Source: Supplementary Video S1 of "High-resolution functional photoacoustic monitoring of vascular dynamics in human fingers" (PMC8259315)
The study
The authors use high-speed optical-resolution photoacoustic microscopy, in which pulsed laser light absorbed by haemoglobin produces ultrasound, to image small blood vessels in the finger of a healthy volunteer without contrast agents, and test which vascular measurements it can provide.

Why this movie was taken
It is the continuous recording of one cross-sectional plane (B-mode) of the finger, imaged at 50 Hz; this part of the study concerns arterial pulsation. Left panel: the cross-section, with depth running downward; brighter red-yellow means stronger photoacoustic signal. Labels mark skin and blood vessels. A green box marks the tracked vessel; the green dotted line appears to mark its depth (not explained in the paper). Right panel: axial position displacement (µm) of the strongest pixel in the tracked region, plotted against time. Printed clock 0.10 to 13.78 s; 206 movie frames, about 0.07 s apart. Scale bar 200 µm.

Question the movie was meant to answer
Does the axial position of a finger blood vessel change over time, and if so, by how much and with what time course?

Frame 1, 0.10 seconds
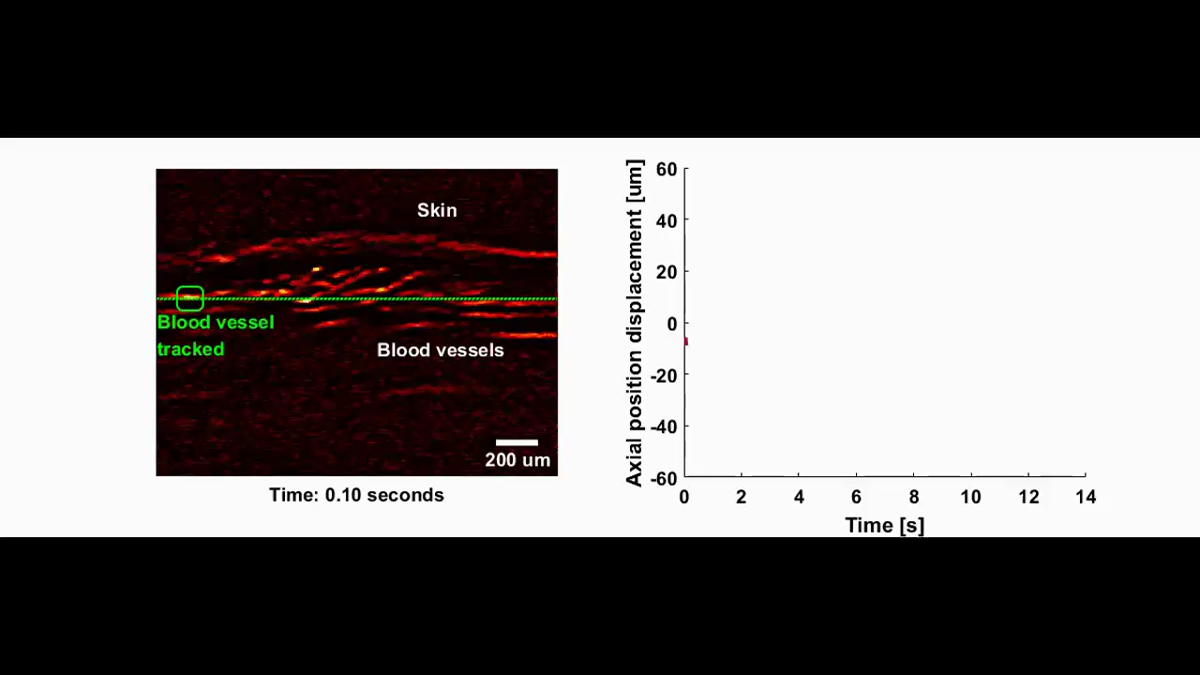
The microcirculation of a living finger is seen here through its own haemoglobin: red cells absorb the laser pulses and emit ultrasound, so blood-filled vessels stand out from the poorly absorbing dermis. The skin forms the shallow, gently arched band, whose signal probably comes largely from epidermal melanin. Beneath it, short slanting segments rise toward the surface, probably capillary loops or their feeding vessels in the dermal papillae, while flatter segments below fit a horizontal plexus of arterioles and venules. Only pieces crossing this plane appear, and their shape alone cannot separate arteries from veins.

Normally, each heartbeat sends a pressure wave into the digital arteries, distending compliant vessels and briefly increasing the finger's blood volume. Tissue should therefore shift slightly with each beat, about once per second at rest, with slower breathing, vasomotor or hand movements possibly superimposed. The recording tests this by following the strongest pixel of one vessel in depth, so it reports position, not diameter or flow.

At 0.10 s the tracked vessel is blood-filled and lies close to the dotted line, with its trace just begun near −7 µm. One instant gives an offset from the chosen reference, but cannot yet show the cardiac phase or any pulsation.

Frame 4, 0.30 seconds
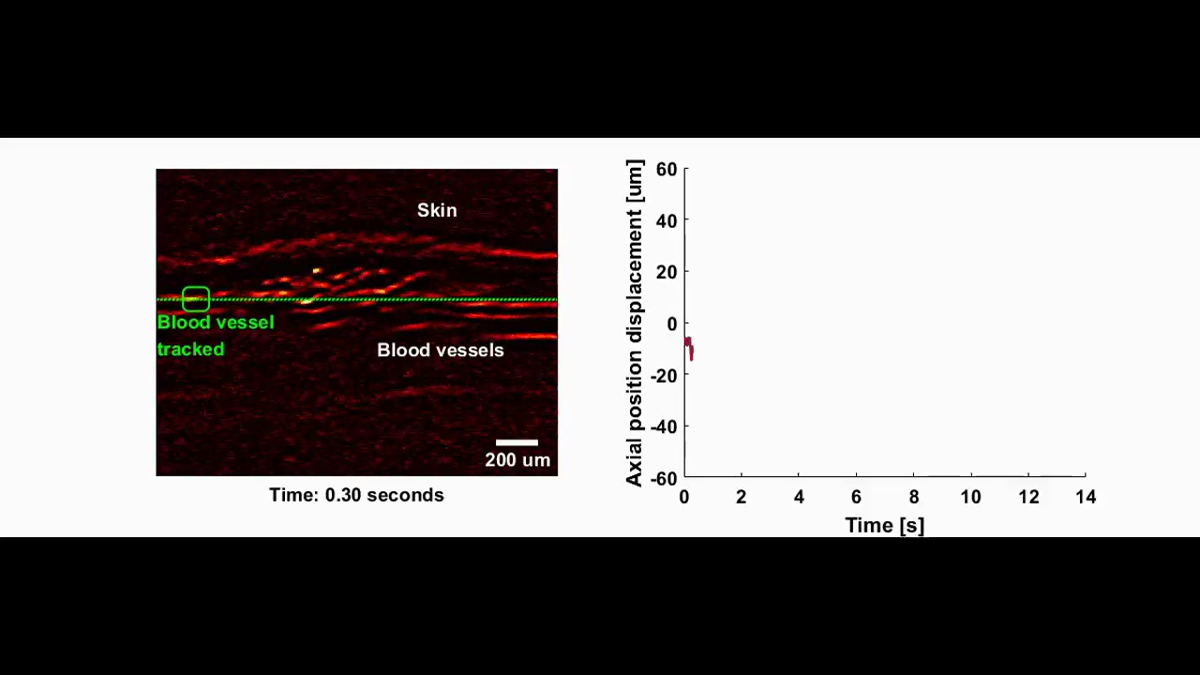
The tissue carrying the tracked vessel has begun to move along the depth axis: the trace holds near −7 µm for about 0.2 s, then drops to roughly −14 µm by 0.30 s. The marker settles slightly lower as this happens, so negative values probably mean deeper. Skin, papillary segments and flatter vessels all sink by about 6 µm while keeping their spacing, which favours shared tissue movement over a change in one vessel's wall.

A shift of some 7 µm in about a tenth of a second is fast enough for a cardiac pressure wave swelling or relaxing the finger's soft tissue, but a small hand movement would look the same. Without a full cycle, systole and diastole cannot be told apart. The tracked point also slides along the vessel while its neighbours keep their lateral positions, so the brightest spot is probably hopping along a blood-filled segment; if that segment is tilted, this adds some apparent depth change.

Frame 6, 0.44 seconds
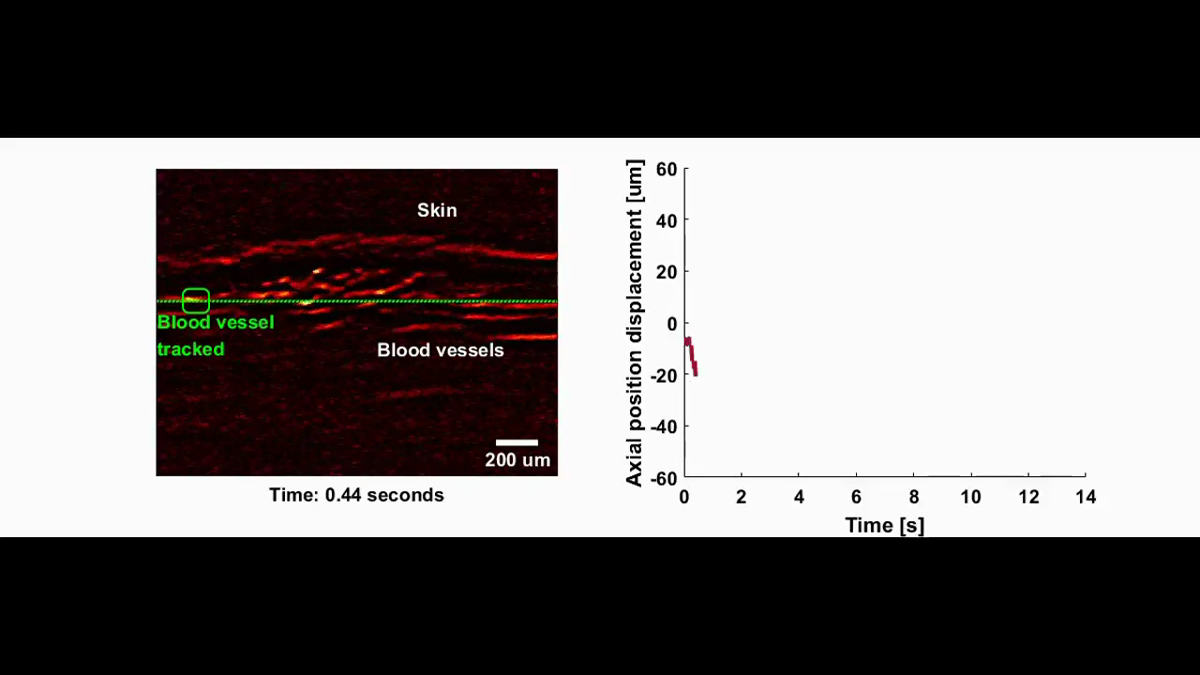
The finger tissue keeps moving deeper as a unit: the tracked vessel descends from about −14 to −20 µm by 0.44 s, bringing the excursion to roughly 13 µm in a quarter of a second. The skin band and the flatter vessels below sink by a similar few micrometres without changing their spacing. This strengthens the case for bulk displacement of the soft tissue and its surface over distension or constriction of a single vessel.

The tracked point hops sideways along the segment and then returns to where it was at 0.30 s, now deeper, so sliding along a tilted vessel cannot explain the net descent. The dotted line descends with the vessel, so it follows the vessel's depth and is not a fixed reference.

A quarter-second one-way movement fits part of a cardiac cycle, probably the finger's volume changing with arterial pressure, but drift of the hand remains possible until the tissue reverses and repeats.

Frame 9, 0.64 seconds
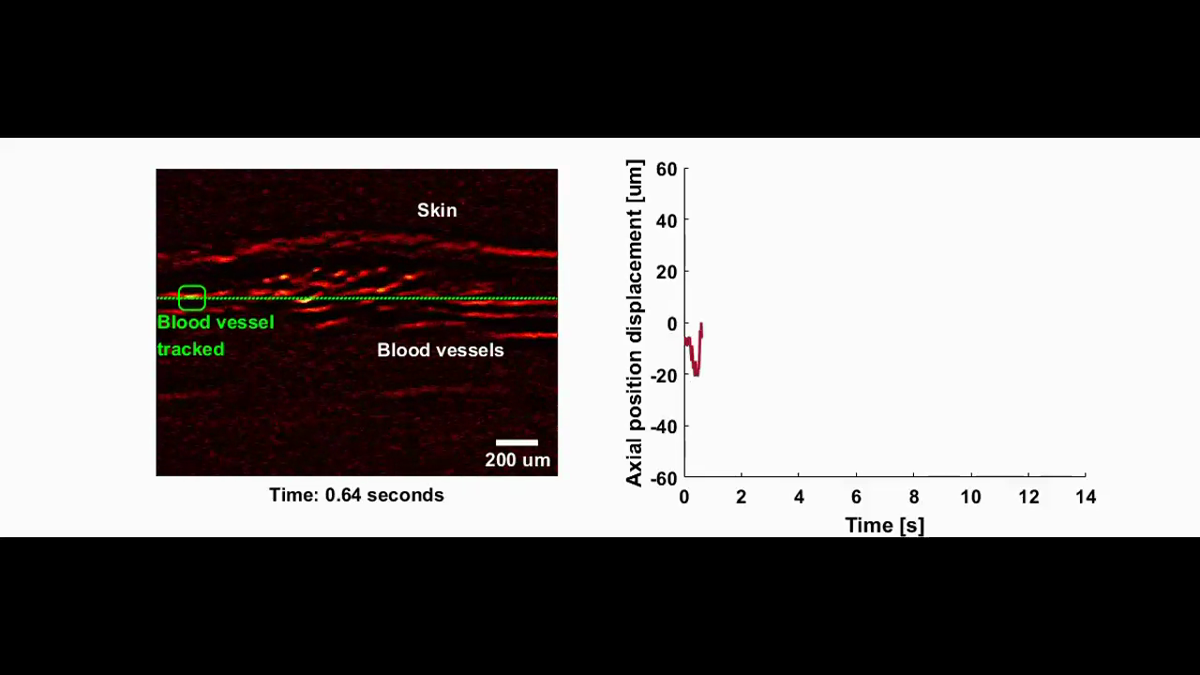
The finger tissue now reverses: after a brief pause near −20 µm around 0.50 s, the tracked vessel moves toward the detector, gaining some 15-20 µm in about a tenth of a second. It peaks near 0 µm, then slips back to about −5 µm by 0.64 s; the surrounding tissue does not follow that last step, so it is tracking jitter. The skin band, the papillary segments and the flatter vessels below lift by some 10-12 µm together with their spacing kept, so this is again mainly displacement of the whole tissue.

The rise is several times faster than the preceding descent. That asymmetry resembles an arterial pulse, with a steep systolic upstroke after a slower diastolic fall, so the rise is probably the finger swelling as arterial blood arrives, and the earlier sinking the end of the previous beat's run-off. A finger twitch could produce the same jump; a second upstroke about a second later would argue for the heartbeat.

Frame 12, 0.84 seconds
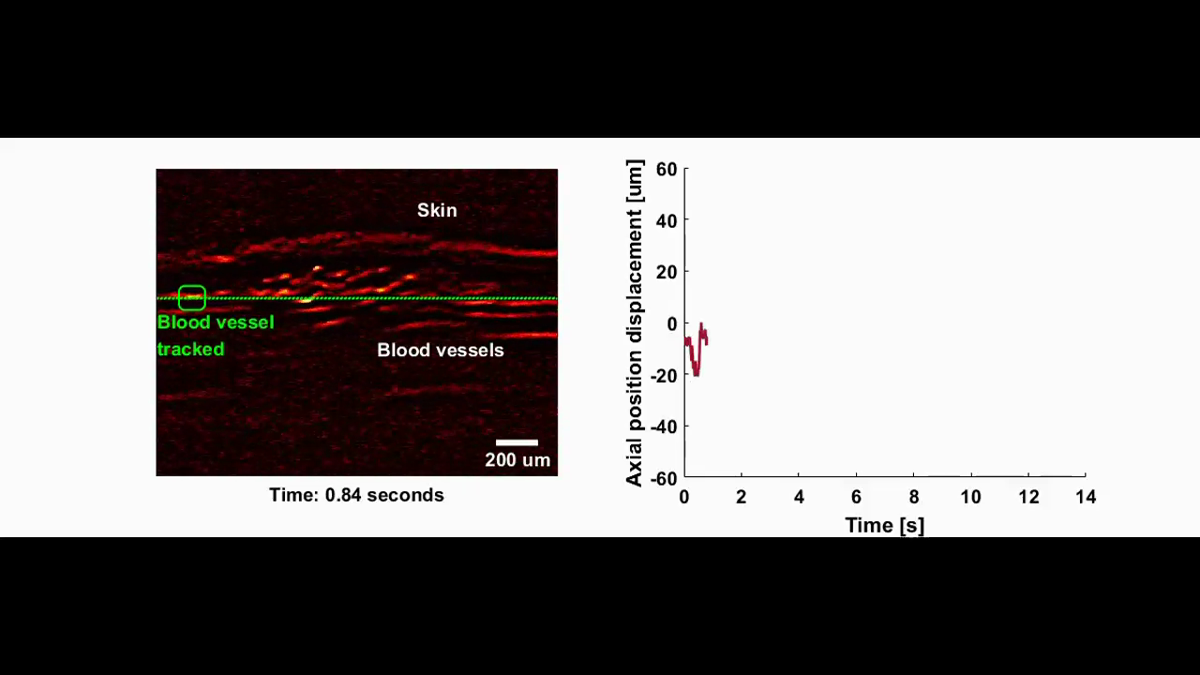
The finger tissue stays near its raised position after the fast upstroke, and the tracked vessel wavers between about −3 and −8 µm over these 0.2 s. The skin band, papillary segments and deeper flat vessels likewise show no clear shift. The trace dips to about −6 µm, recovers to −3 µm near 0.75 s, then slips toward −8 µm by 0.84 s. A dicrotic-type secondary wave could produce such a bump, but each swing is only a few micrometres, comparable to the earlier tracking jitter, so I would not call it one.

The vessel is now back near its starting level of −7 µm, so the first descent was reversible rather than a steady drift of the hand. A plateau after a steep rise fits tissue that stays filled while arterial blood drains through its microvessels, though a twitch that settled would look the same. If the heartbeat drives this, a second sinking phase should follow soon.

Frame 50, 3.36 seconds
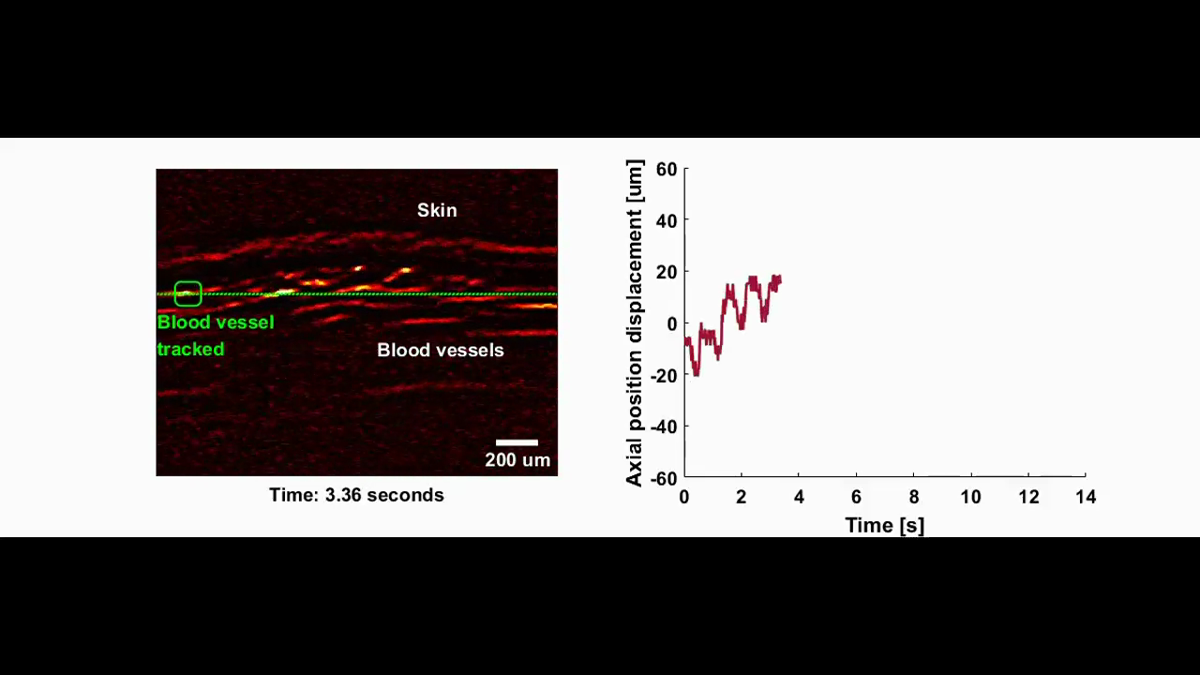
The finger is now visibly pulsing. The tracked vessel's trace bottoms near 0.45, 1.2, 2.0 and 2.8 s and climbs again after each low point, so the predicted second sinking phase came and kept repeating. The roughly 0.8 s period, about 75 per minute, fits a resting heartbeat far better than a twitch. In other volunteers, finger vessels moved in phase with a simultaneous optical pulse signal, at the same frequency (PMC9133750). Here the trace swings about 15-30 µm; skin, papillary segments and flat vessels rise together by a somewhat smaller 12-25 µm, probably as arterial inflow swells the finger and run-off lets it recoil.

The tracked vessel's latest fall looks about as quick as its rise, but the tissue around it rises steeply and sinks over some 0.4-0.5 s in each complete beat. The slow-fall, fast-rise asymmetry therefore holds, and the tracked point's hopping roughens it.

A slower shift lies beneath the beats: the trace's low points climb from −20 to about 0 µm. The tissue has also slid some 20 µm sideways, and the papillary segments and skin contour have changed pattern, so different tissue probably now lies in the plane. That favours hand movement, though breathing or slow filling could contribute.

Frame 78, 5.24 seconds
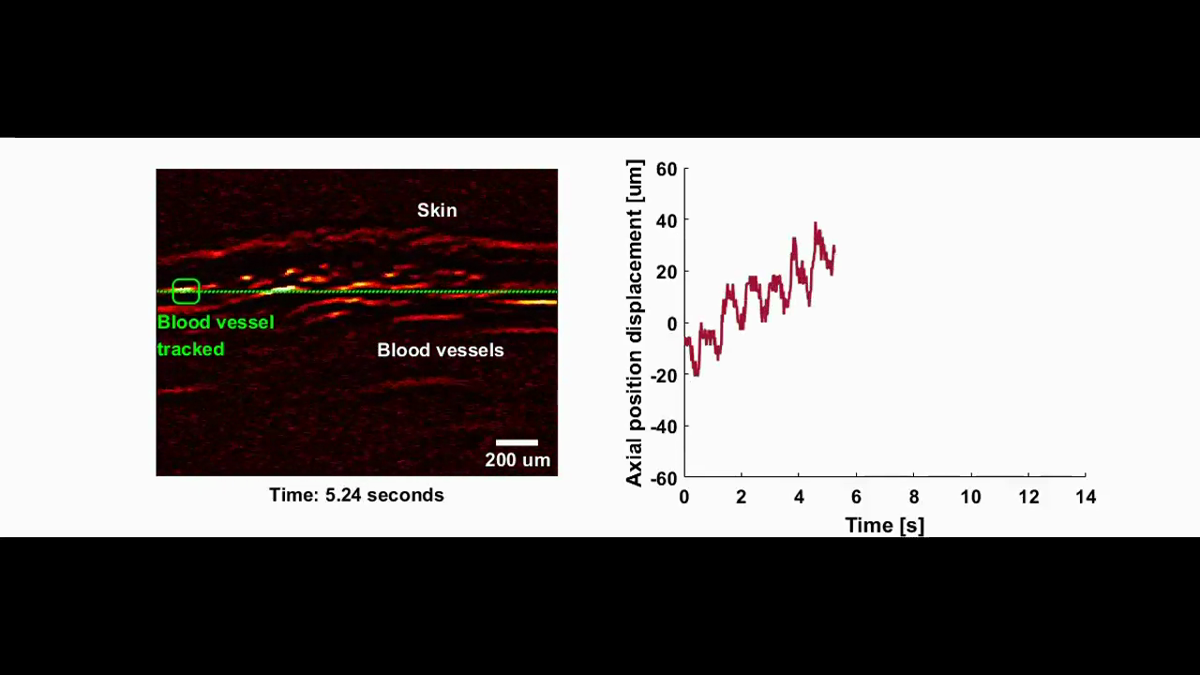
The finger keeps pulsing at the same pace while the tissue moves progressively closer to the detector. The tracked vessel reaches new low points near 3.55, 4.35 and 5.1 s, so the roughly 0.8 s period holds, which strengthens the heartbeat reading. In the latest full beat its trace rises from about 6 to 39 µm in a quarter of a second, then sinks to 18 µm over some 0.55 s with small bumps. This steep-rise, slow-fall shape fits systolic filling followed by run-off. The next upstroke has just begun.

The trace's swings look larger, about 20-33 µm, but skin, papillary segments and flat vessels rise only some 13-20 µm in these same beats, no more than before. The tracked point hops sideways along its vessel at this time, so the extra size is probably tracking and not a stronger pulse. The low points continue upward unevenly, and each beat sinks back less than it rose. The papillary segments differ from those at 3.36 s yet largely persist through the latest beat, so tissue is probably sliding slowly through the plane. Hand drift could account for the upward shift; slow filling or a breathing influence cannot be excluded.

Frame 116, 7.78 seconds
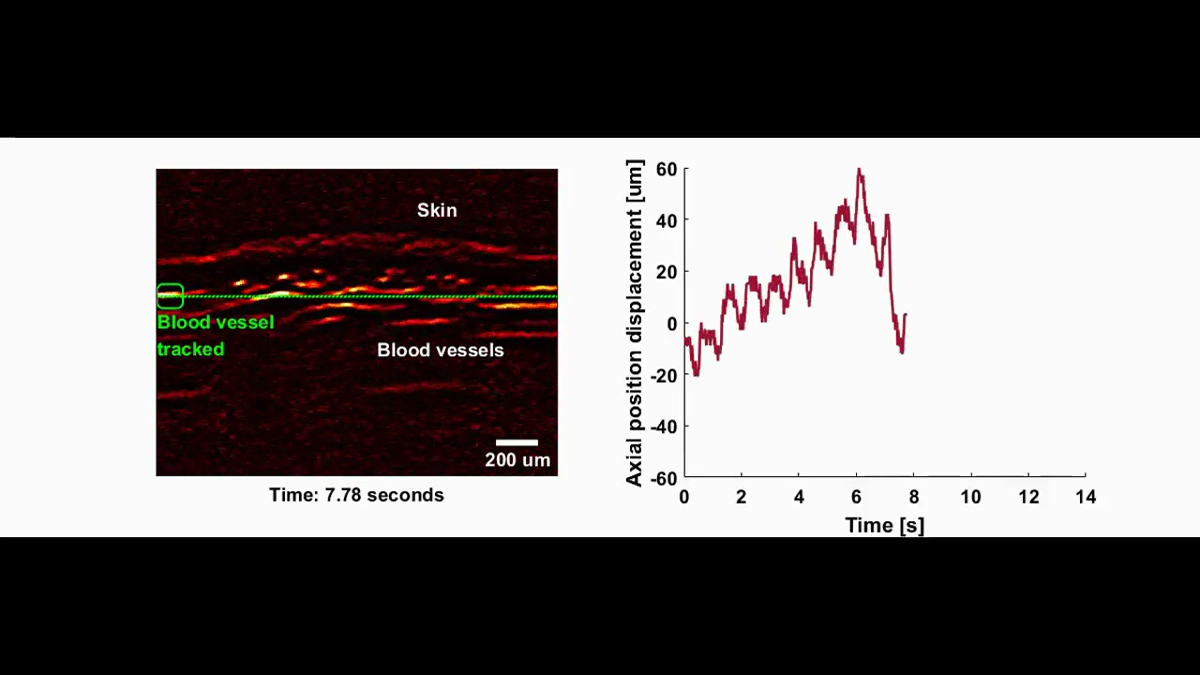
The finger abruptly loses the shift toward the detector it had built up, while the heartbeat rhythm continues. The tracked vessel climbs to about 60 µm near 6.1 s, then sinks from about 42 to −12 µm between 7.1 and 7.6 s, most of it in the first 0.2 s. Low points near 5.95, 6.8 and 7.6 s keep the roughly 0.8 s period, and a new rise of about 15 µm has begun.

That fall exceeds any earlier beat, so it is probably pulsatile run-off plus faster displacement of the finger. Skin, papillary segments and deeper vessels sink together by some 40 µm, roughly keeping their spacing, which argues against constriction of one vessel. Since 5.24 s the tissue has also slid some 30-40 µm sideways, nearly all of it before the fast fall, so the fall itself is almost purely along depth. A shift of the finger in two directions, one after the other, favours hand movement; breathing could contribute.

The sideways slide has carried the tracked segment to the border of the imaged field by about 7.4 s, so its later positions are less secure than those of the layers around it.

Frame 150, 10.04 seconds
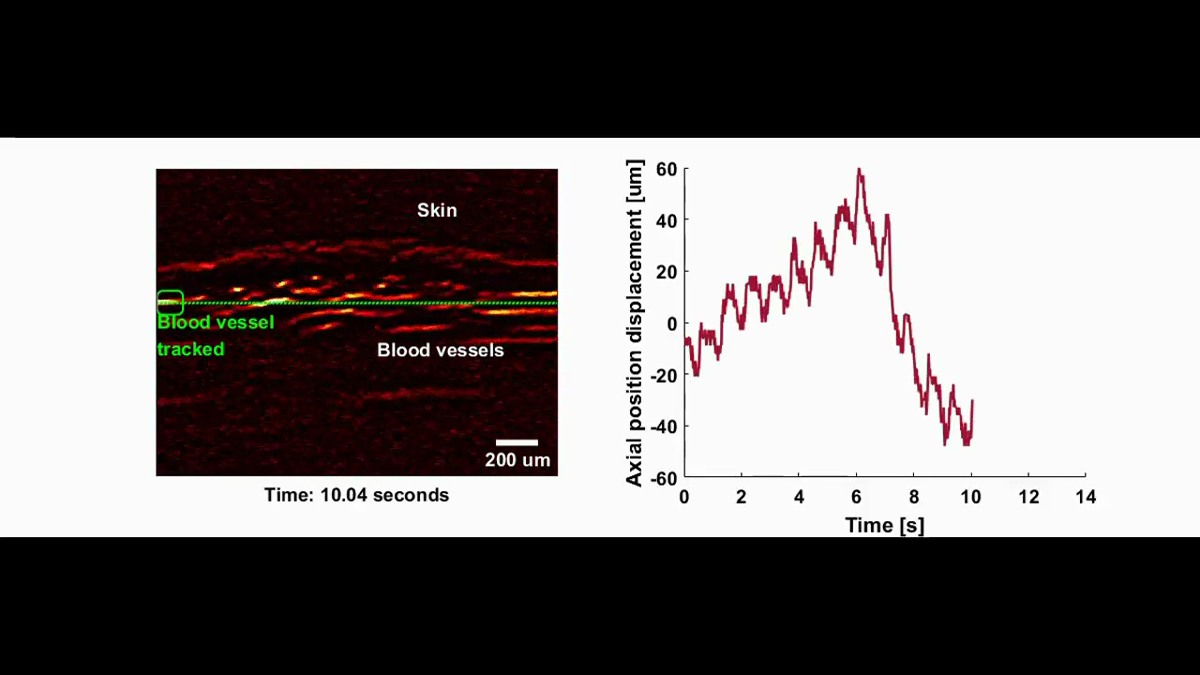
The finger keeps pulsing with the heart while its slow descent continues, then eases. The tracked vessel bottoms at about −35 µm near 8.45 s, then near −48 µm at 9.1 s and again at 9.8-9.95 s. The roughly 0.8 s spacing therefore survives the large displacement; the upstrokes of the surrounding tissue stay 0.73-0.80 s apart. In the last full beat the vessel rises some 24 µm in about a quarter of a second, sinks over 0.4 s and lingers at its low before the next upstroke, as expected of filling followed by run-off.

Skin, papillary segments and deeper vessels sit some 32-35 µm deeper than at 7.78 s with similar spacing, so the finger has again moved as a whole, with a further sideways slide of about 10 µm. The papillary pattern has partly changed, probably because slightly different tissue lies in the plane. The whole slow excursion now spans about 10 s and its descent passes below the starting level. That favours hand drift over one ordinary breath, although slow vasomotor volume changes could contribute.

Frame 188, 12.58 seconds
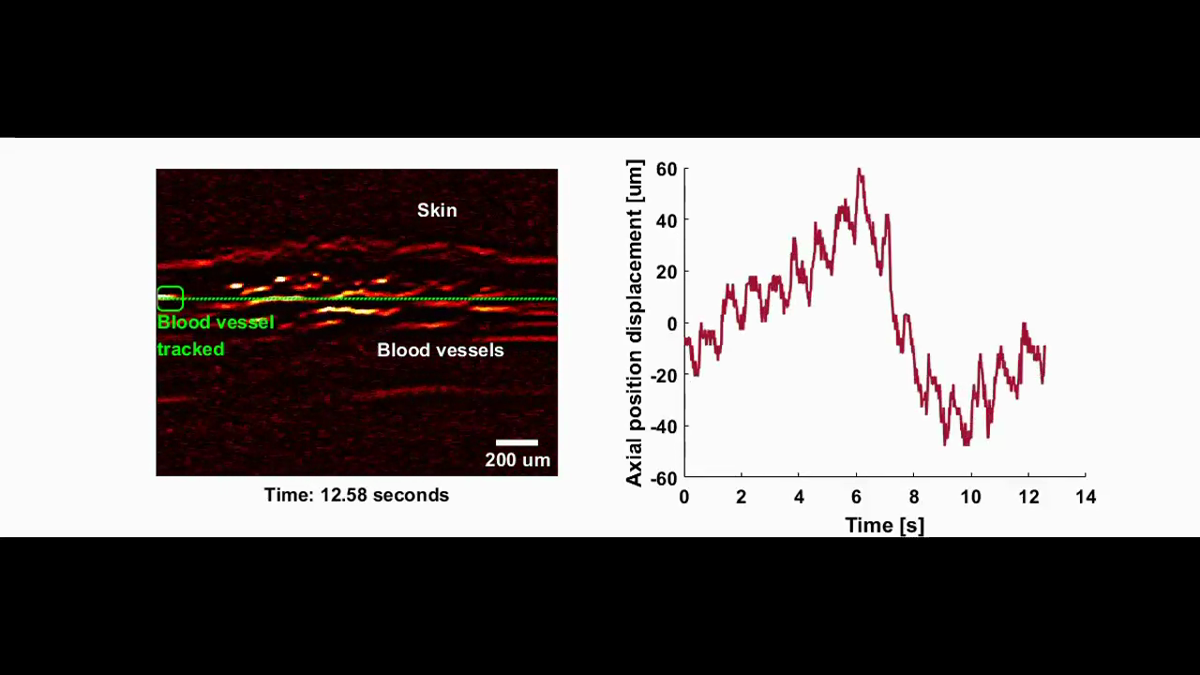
The finger reverses its slow descent and moves back toward the detector, still pulsing with the heart. The tracked vessel's low points climb from about −48 µm near 9.85 s to −45, −30 and −24 µm at roughly 10.6, 11.6 and 12.5 s. Those points look unevenly spaced, but the upstrokes of skin, papillary segments and flat vessels come at a regular 0.80-0.87 s.

In the last full beat the vessel rises about 30 µm in a quarter of a second, then sinks 24 µm over some 0.65 s, pausing partway; the tissue around it rises some 22-25 µm and sinks over the same time. This again fits quick systolic filling and slower run-off, and a new upstroke follows. The trace's sharp spike and plunge between 10.3 and 10.6 s is not shared by skin or neighbouring vessels, which fall gradually through that beat, so it is probably the tracked point jumping within a segment cut off at the border of the field, not a different pulse shape.

Different segments of the flat vessels are now prominent, but persist through the latest beat. The plane has probably shifted slowly, so brightness cannot be read as blood volume. The reversal rules out steady one-way drift; hand movement remains likely, though slow vasomotor or respiratory influences, near a ten-second scale, cannot be excluded.

